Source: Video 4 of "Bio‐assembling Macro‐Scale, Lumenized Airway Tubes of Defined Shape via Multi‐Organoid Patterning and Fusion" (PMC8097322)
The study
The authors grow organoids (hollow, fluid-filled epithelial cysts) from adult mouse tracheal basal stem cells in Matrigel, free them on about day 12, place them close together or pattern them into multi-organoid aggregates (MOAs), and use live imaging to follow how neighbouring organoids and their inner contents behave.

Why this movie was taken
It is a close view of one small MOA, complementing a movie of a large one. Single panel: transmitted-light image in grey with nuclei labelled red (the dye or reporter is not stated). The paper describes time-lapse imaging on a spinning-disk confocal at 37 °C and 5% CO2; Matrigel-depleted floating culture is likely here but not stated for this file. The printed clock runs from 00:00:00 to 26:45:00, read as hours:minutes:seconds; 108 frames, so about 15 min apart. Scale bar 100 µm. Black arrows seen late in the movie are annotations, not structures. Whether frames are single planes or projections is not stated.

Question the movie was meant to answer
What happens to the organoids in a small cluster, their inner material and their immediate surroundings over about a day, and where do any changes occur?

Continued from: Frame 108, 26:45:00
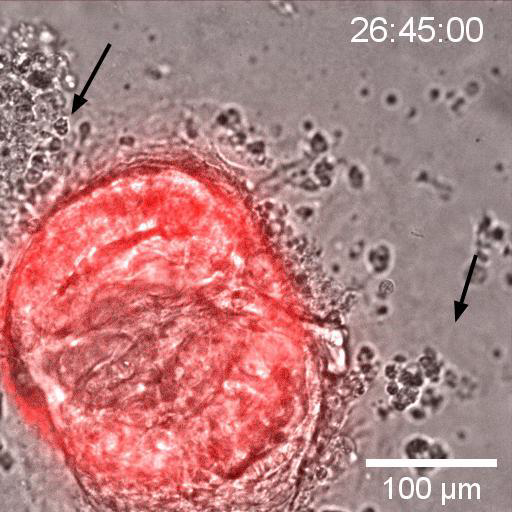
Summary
Airway organoids are sealed cysts: ion and water transport inflates the lumen, and shed cells and mucus are normally trapped inside. Brought into contact, these three adhered, compacted and cleared material through their outer walls. By 02:30 they were exchanging free surface for contact and the large cyst had begun to deflate. At 02:45, about a dozen round bodies with almost no nuclear label appeared beside the dense organoid's free wall while the large cyst's profile shrank by another fifth. The same stretch of wall probably released material again at 06:15 and in steps from 07:15 to 08:15; the change at 11:30 may be only regrouped debris. Between 05:15 and 06:45 the third organoid's dome sank about 20 µm into the cleft. The large cyst kept deflating, and by 10:00 its wall looked broad, as expected of an epithelium relieved of stretch, although a covering cell layer or focus may contribute. At 13:15 a granular clump appeared outside its opposite wall as its luminal mass became smaller; the clump reached at least 80 µm by 13:45. From 16:00 the aggregate rounded up and debris regrouped, probably bound by mucus. The partition became hard to trace after about 23:00, but no clear passage appeared.

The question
The movie answers this partly. Inner material most likely left through free outer walls, away from the contact: repeatedly from the dense organoid (02:45, 06:15, 07:15 to 08:15) and once, in bulk, from the large cyst (13:15 to 13:45). The arrows appear at 02:45 and 13:15 and mark both sites; the authors describe the movie as release of inner material from two local sites. Abrupt appearance against the wall and a smaller luminal mass support release over drift, but no opening is resolved, and some debris certainly drifts and regroups. Adhesion and compaction are clear when 00:00 is compared with 16:00. Lumen fusion is unanswered: folds still cross the interior at 26:45, and the third organoid's lumen was never readable. In pancreatic and kidney-cell cysts, luminal pressure drives lumens to fuse (PMC12238380), so venting outward may have worked against joining here; that is a guess.

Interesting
1. The dense organoid's releases recur at one stretch of wall, suggesting a weak spot that opens and reseals. Site recurrence: moderately sure; resealing: less so. Luminal dextran, a membrane reporter and ZO-1 imaging in fast 3D would test it; blocking myosin would show whether contraction drives it.

2. The large cyst's deflation only partly coincides with visible expulsion: it shrank before 02:30 and between 08:30 and 10:45 without a clear burst, and its wall seemed to thicken. Fluid may leak or be absorbed separately from solids. Pancreas and bile-duct tumour organoids also inflate and suddenly collapse (PMC7903752). Fairly sure of shrinkage, less of thickening. Volumetric imaging with forskolin, or with CFTR or ENaC inhibitors, would separate these.

3. A nucleus-bearing band bridges the cleft from about 12:30 and the outer walls become layered. The authors' companion movie shows one organoid sending a cell sheet over its neighbour, so the cluster may be gaining a shared envelope; this is moderately likely. Labelling each organoid differently would test it.

4. Bodies increasingly stud the outer walls after 16:00, and strands tether some by 26:45. Mucus from the lumen is likely; alternatively, some epithelium has turned apical-out, as airway organoids can when matrix is fully removed (PMC9089294). The second is a guess. MUC5AC, acetylated tubulin, KRT5 and a viability dye would discriminate.

